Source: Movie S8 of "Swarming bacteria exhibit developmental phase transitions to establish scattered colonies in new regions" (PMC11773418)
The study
The authors grow C. ochracea, an anaerobic bacterium that glides using the type 9 secretion system, on agar, film the developing swarms with a stereoscope in a humidified anaerobic box at 37°C, and measure local motion by particle image velocimetry (PIV).

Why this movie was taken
It is the PIV speed map of one replicate (example 2, raw images in Movie S2), wild type on Trypticase Soy-yeast extract-hemin plates with 1% agar, started from a 5 µl spot of culture. It is not a direct image of cells: each block is one point of the PIV grid, coloured by the local speed of a group of cells. No colour bar is shown; dark blue is presumably slow and green to yellow-orange faster. Velocities are smoothed over 10 frames. Single panel; raw images every 5 min; printed clock 24 to 53 hr after inoculation (rounded hours). No scale bar. The supplement also lists Movie S9 as from Movie S2, probably a typing error.

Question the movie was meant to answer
How is swarm speed distributed in space, and does this change over time?

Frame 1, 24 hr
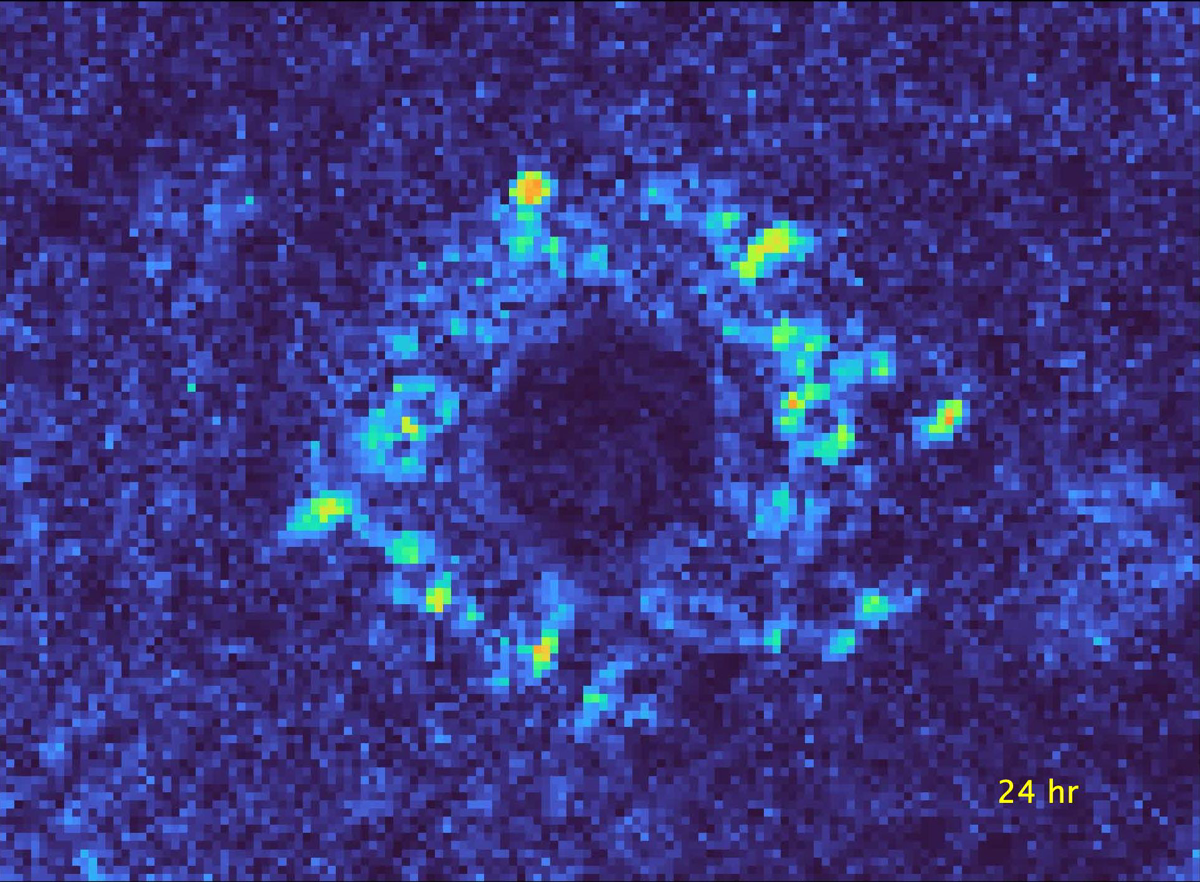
Capnocytophaga ochracea is a rod-shaped anaerobe that moves without flagella. From work on related Bacteroidota, a proton-driven motor coupled to the type 9 secretion system carries adhesins such as SprB along the cell surface; when these grip the substrate or a neighbour, the cell glides. On agar, growth and crowding let gliding cells travel as groups and spread as a swarm. The experiment asks where in that swarm groups move fastest, and whether the pattern shifts as the colony ages. Each block reports a group's speed, not its direction or cell density.

At 24 hr the swarm is active but patchy. The roughly round core, probably the original inoculation spot, is nearly still, while a broken ring around it holds compact patches of fast-moving cells separated by slow stretches. Some fast patches lie at the outer side of the ring, and one sits beyond it, perhaps the tip of an advancing projection. Motility is therefore local rather than uniform along the periphery. The core cells may be jammed, starved or strongly attached; speed alone cannot say. The weak speckle farther out is probably PIV noise over uncolonised agar, so it should not be read as cells moving there.

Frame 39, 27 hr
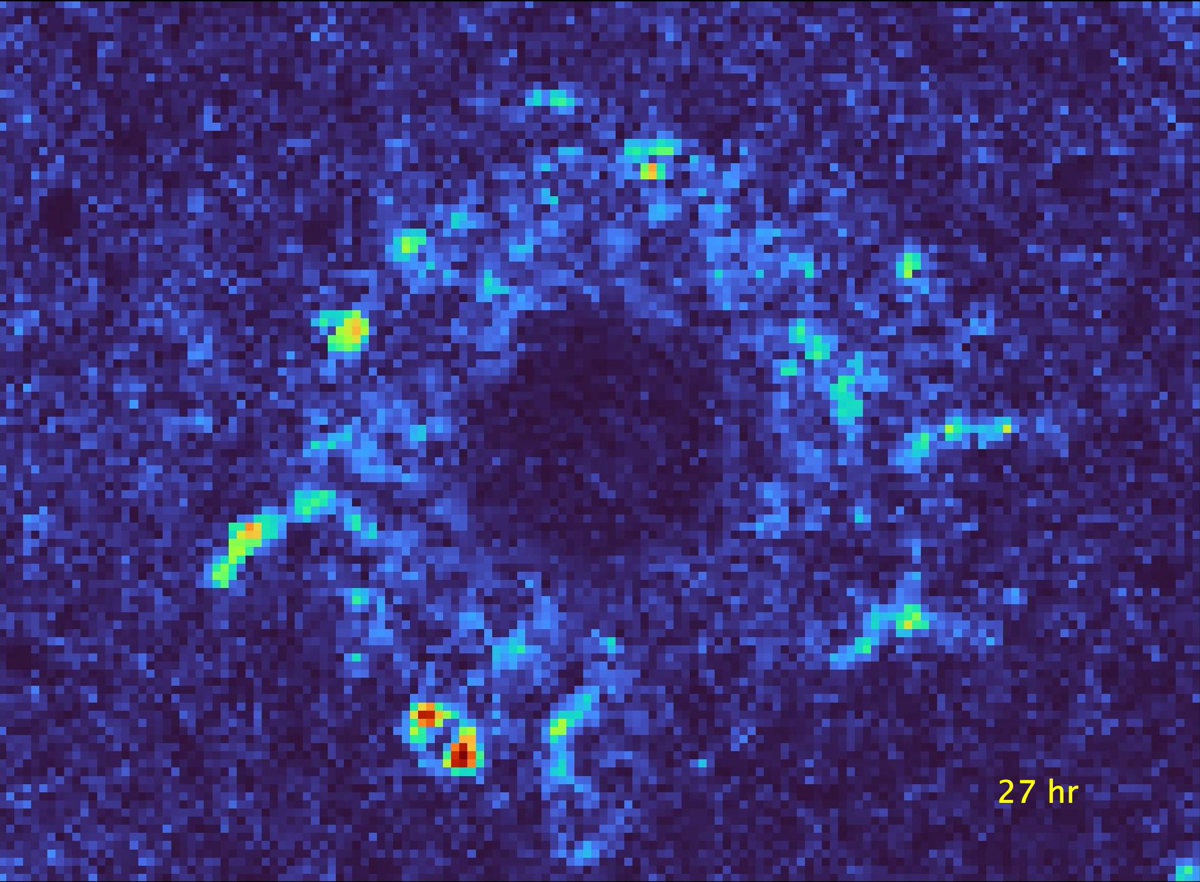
The swarm is now expanding by moving thin bands of cells outward, while many of the groups nearer its core slow down. The isolated fast group beyond the ring stayed nearly in place until about 25 hr, then became an outward-reaching streak, which supports the earlier projection-tip idea. On the opposite side, another streak lengthened away from the ring, often fastest near its tip. In the raw images of this swarm, that streak is a faint curved band that moves mainly sideways. A fast streak therefore need not be a stream of cells running along its length; the whole band can sweep across the agar, probably as gliding cells press its front forward.

One outlying group appeared during the first hour, sped up, and became two very fast lobes around a slower centre. In the raw images these are opposite arcs of an opening loop, and their separation nearly doubled between 25 and 27 hr. A vortex could look similar in speed alone, but these arcs move apart. Cells may also glide along the loop, perhaps too fast for images taken every 5 min to follow.

The quiet zone around the core has widened, so inner cells may be jamming or running short of nutrients as the most vigorous motion shifts outward.

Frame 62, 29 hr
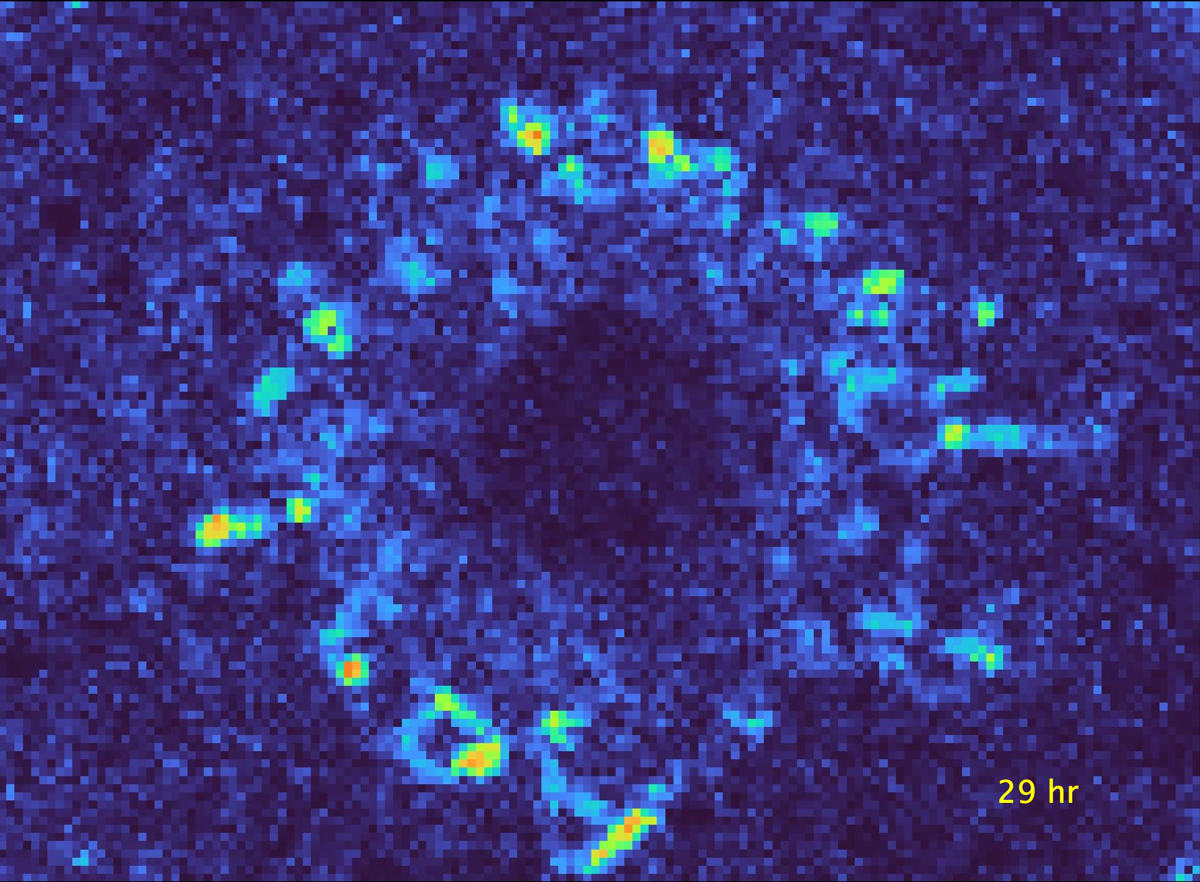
The outlying group is now a nearly closed loop of cells that keeps opening around a slow centre. In the raw images its two sides moved apart by a further half between 27 and 29 hr, and the measured displacement points outward all around it. Its slow centre is therefore probably agar with few moving cells, enclosed by the loop, rather than the axis of a vortex. The peak speed fell after 27 hr and one flank stayed fastest, so the loop opens unevenly. Cells that push outward while staying in side-by-side contact would stretch a band into this shape, with growth perhaps supplying extra cells.

Expansion is not steady. One projection slowed, then sped up again along a changed course, while a group at its base flared between 28 and 29 hr and subsided. Elsewhere a hooked band developed a straight, very fast outer segment, which also sweeps outward across its own length. Fast groups now sit mostly along the outer margin, and the cells behind them have slowed further. Probably, uncrowded agar or fresher nutrients sustain gliding there, while crowding damps it inside.

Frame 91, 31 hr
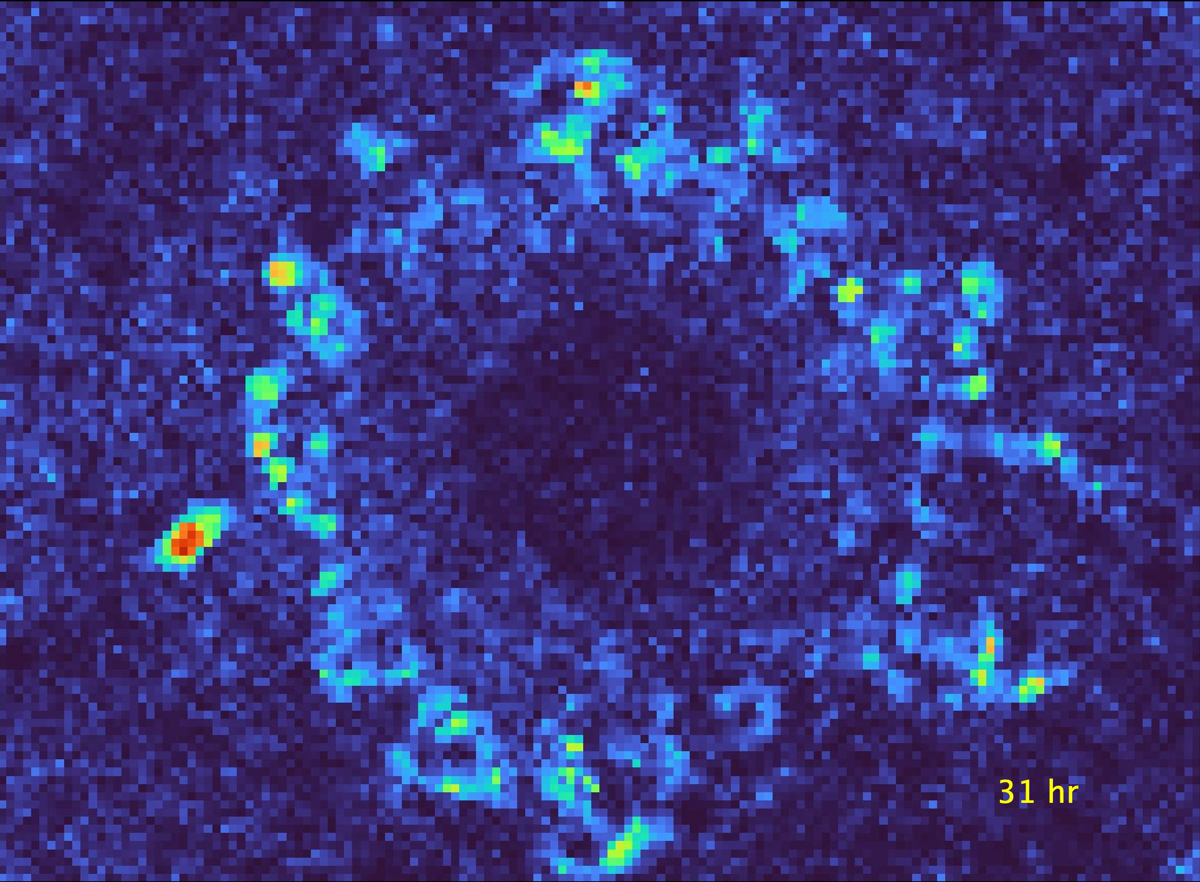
The swarm's fast cells are becoming organised into linked margin bands and loops, while the quiet zone behind them continues to widen. Along one flank, isolated fast groups joined into a narrow chain following the edge. Probably, neighbouring groups merged or aligned, since gliding rods in contact tend to travel together.

Beyond that flank, one projection lost the moving trail behind it. Its tip became a compact, very fast group that shifted outward only slowly. In the raw images this tip is a short bright arc sweeping outward across its own length, and that sweep is about as fast as the displacement measured for the group. Its speed is therefore genuine slow advance, with no need for hidden circulation; fast here means fast only relative to the rest of the swarm. The opposite projection behaved differently: its fastest cells shifted from base to outer end as it bent onto a curved course.

The large loop surged on one flank around 30 hr, as that side was still moving out, then slowed into a more even ring. A small, weaker ring also appeared nearby and lasted, suggesting that loop formation recurs at the margin.

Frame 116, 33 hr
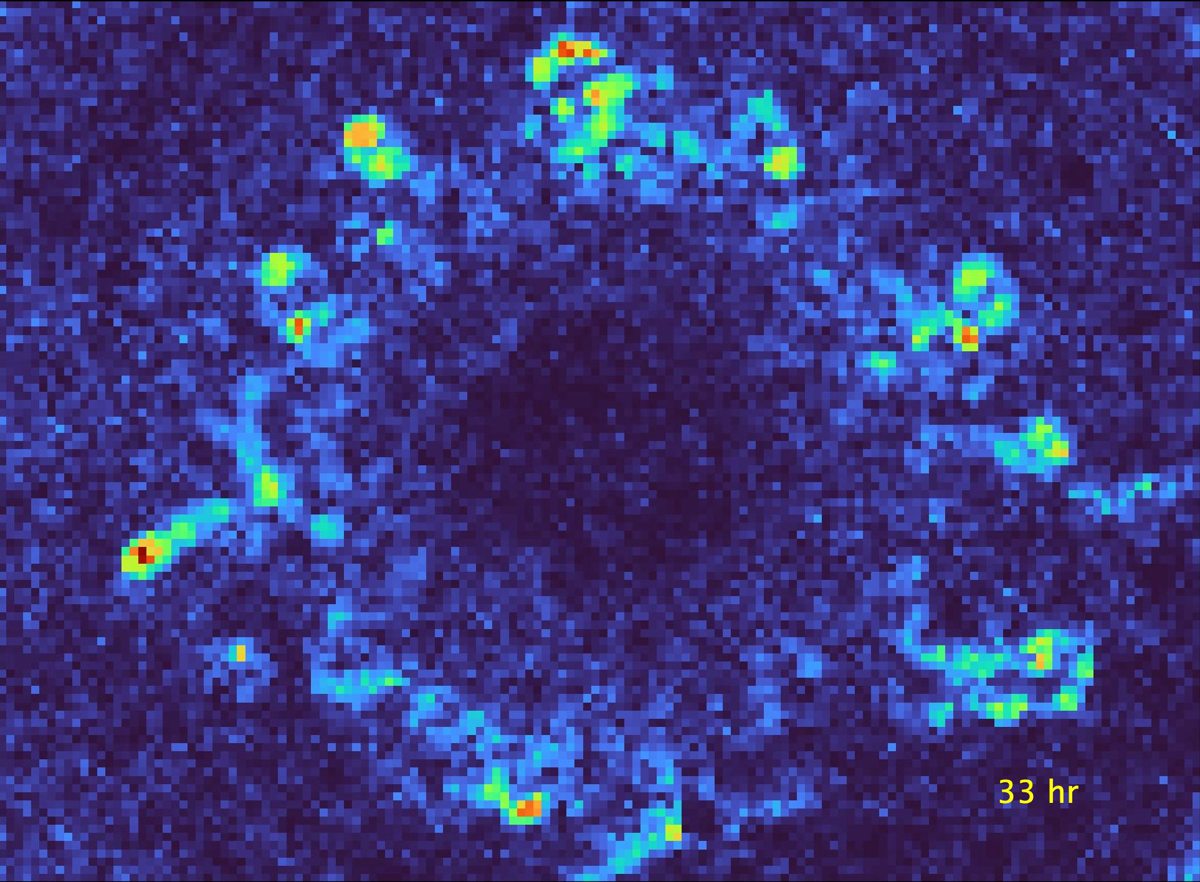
The swarm's margin is being rewired: bands and loops replace one another within an hour or two, around a still interior. The isolated projection tip moved outward and ran at its fastest between 32 and 33 hr, before a moving trail fully reconnected it to the margin. In the raw images the tip belongs to a curved band that now reaches back to the edge, and the displacement of that band is outward, across its length. The trail therefore probably marks the rear of the band beginning to sweep too, rather than cells streaming to the tip. The edge chain meets it, and its lower links have slowed.

On the opposite projection, fast cells gathered at the bend into a compact group, while the outer part lengthened and then separated from it by a slow gap. The raw images show the end of a straight line of cells curling into a very small loop at that bend, perhaps because the leading cells turned and met their own line. The neighbouring hooked band has nearly closed into an elongated loop.

Meanwhile the large ring opened into an uneven margin band and the small one faded. In the raw images the large loop is breaking into short pieces with bright dots, so some of its cells may be settling into clusters.

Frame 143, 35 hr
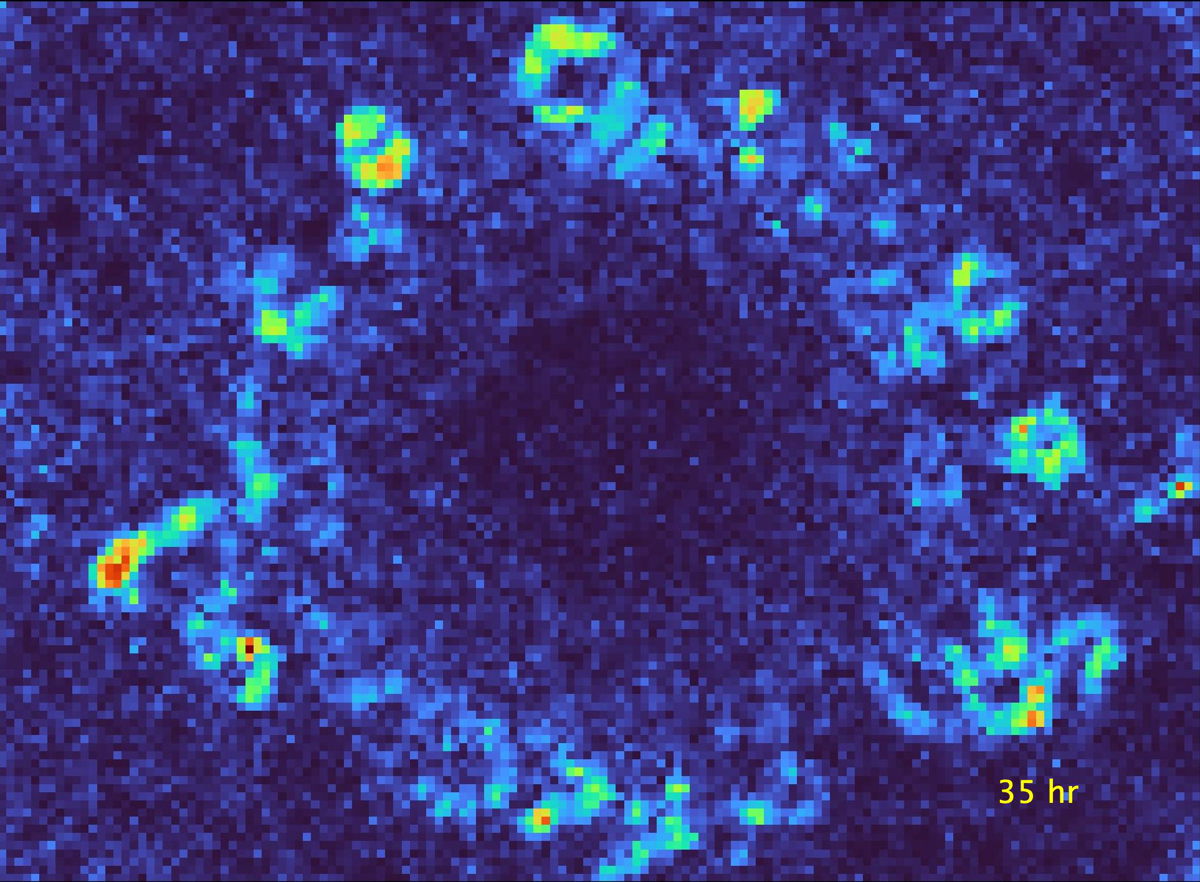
The swarm is at its most active, with the fast-moving area largest near 35 hr at about two and a half times its 27 hr extent, and its margin is turning into separate opening loops. At the bend of the curved projection, the compact group became a small closed ring. In the raw images its radius more than doubled between 34 and 35 hr around a fixed centre, and its displacement points outward on every side. The fast rim is therefore a loop of cells spreading over the agar, rather than a vortex turning in place. The outer part of the projection meanwhile travelled away and the gap behind it widened. On another part of the margin, a fast outer arc slowed as it spread into a larger ring, as expected if its cells are shared along a lengthening edge.

The projection reconnected to the edge chain kept its fast tip and crept outward, curving as it went; its whole band sweeps sideways at that same slow pace. Beside it, a weak group grew from about 34 hr into a fast hook, perhaps recruiting margin cells. The elongated loop broke into a smaller ring-like group and a separate outer arc. The interior stayed still.

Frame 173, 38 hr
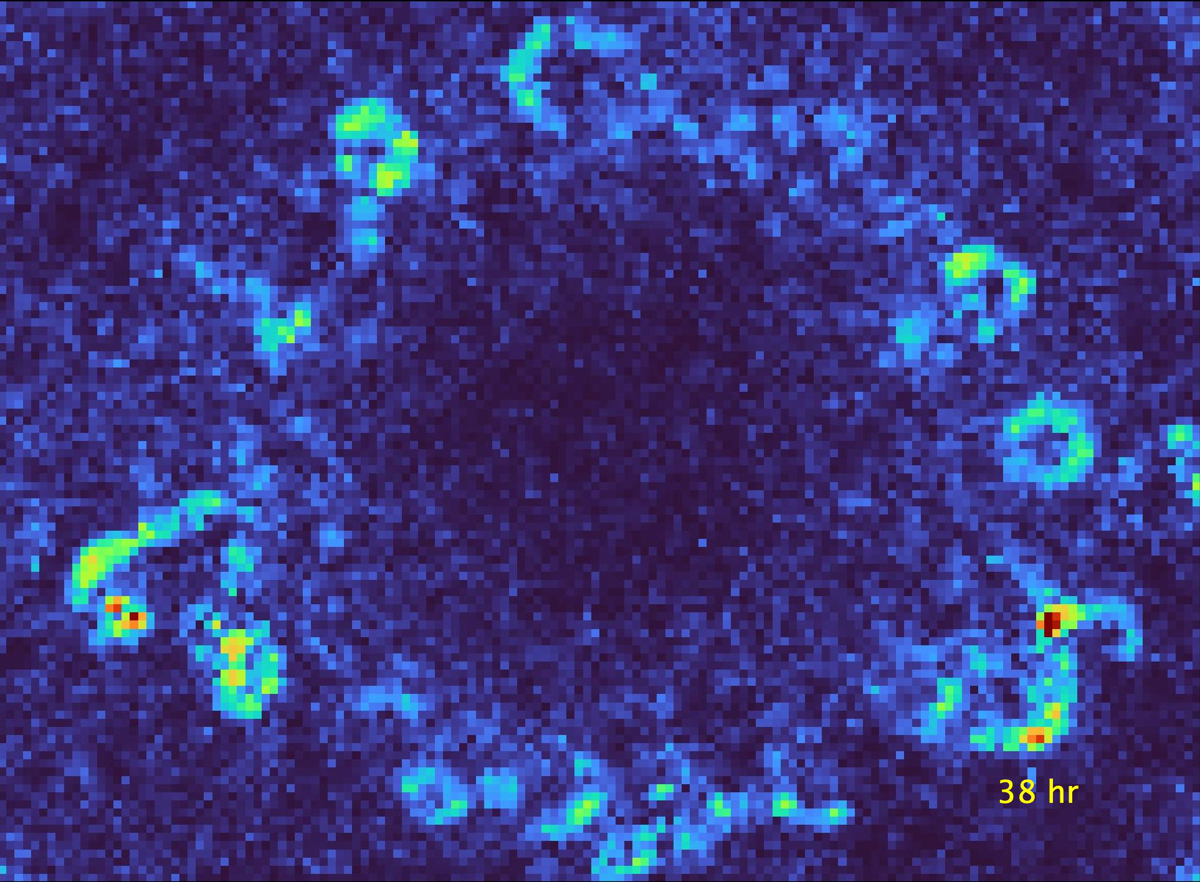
The loops around the swarm's margin are maturing: several widen while their outward motion slows. At the bend of the curved projection, the loop's radius grew by roughly 40% between 35 and 38 hr as its expansion slowed, leaving an evenly slow rim. Across the swarm, a compact two-lobed group likewise opened into a wider ring. The large ring beside it surged on its outer side around 36 hr, then slowed and broke into an arc. In the raw images the rims also thicken into beads, so crowding or adhesion may be stalling them. A weaker counterclockwise drift accompanies the expansion of several loops. Cells may thus also glide along the rim, as counterclockwise swarming is known in Capnocytophaga gingivalis (PMC9127263).

The separate outer arc joined its neighbouring group around 36 hr, forming an S-shaped band. Its junction has been among the fastest sites since about 37 hr. There, a thin band sweeps outward from cells already gathered into a dense mass.

On the opposite flank, the projection turned back on itself, and a compact fast group appeared inside the new hook by 38 hr. Nearby, the weaker hook closed into an elongated ring, whose displacement is again outward. The interior remains still.

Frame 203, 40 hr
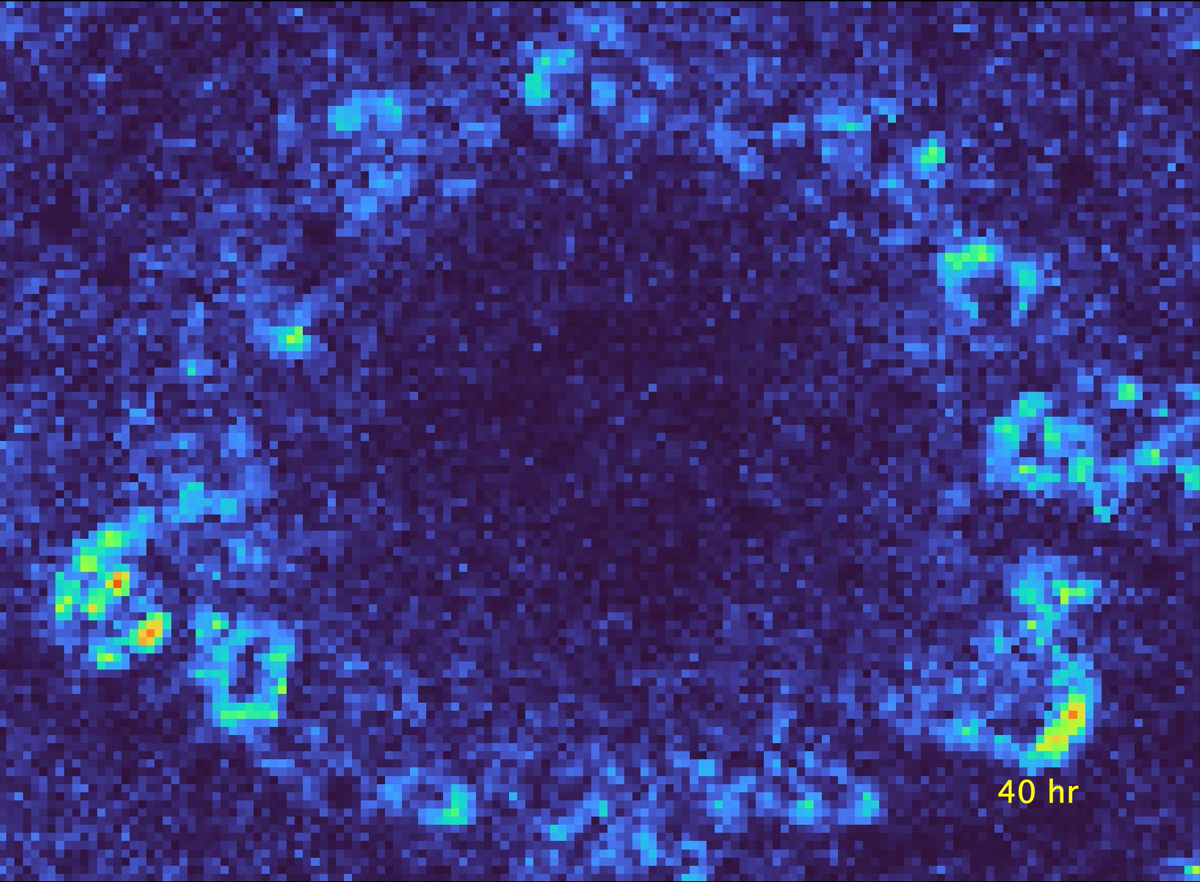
The swarm's fast motion is weakening or fragmenting at much of its margin, because loops that had been opening are stalling. The ring that had opened from two lobes held until about 39 hr, then broke into weak patches; in the raw images its outline is still there, but as a circle of bright beads that stay in place. The loop at the curved projection's bend is following the same course: its rim thickens into dense clumps, its radius grows more slowly, and its speed becomes uneven. Its cells probably pile up and adhere, so the band no longer moves as one. A moving trail linked this loop to the outer part of the projection from about 38 to 39 hr, showing that motion resumed across the earlier gap.

The S-shaped band's junction was fastest until about 39 hr, as a three-armed meeting point, then slowed sharply. A dense mass is building just behind it, so its cells may have been added to that clump. The outer flank of the adjoining group kept moving fast.

On the opposite flank, the hooked projection became a broader cluster with several fast spots. In the raw images a second loop opens inside the hook, so its rim adds spots behind the hook's own front. The neighbouring elongated ring widened and slowed. The interior stayed still.

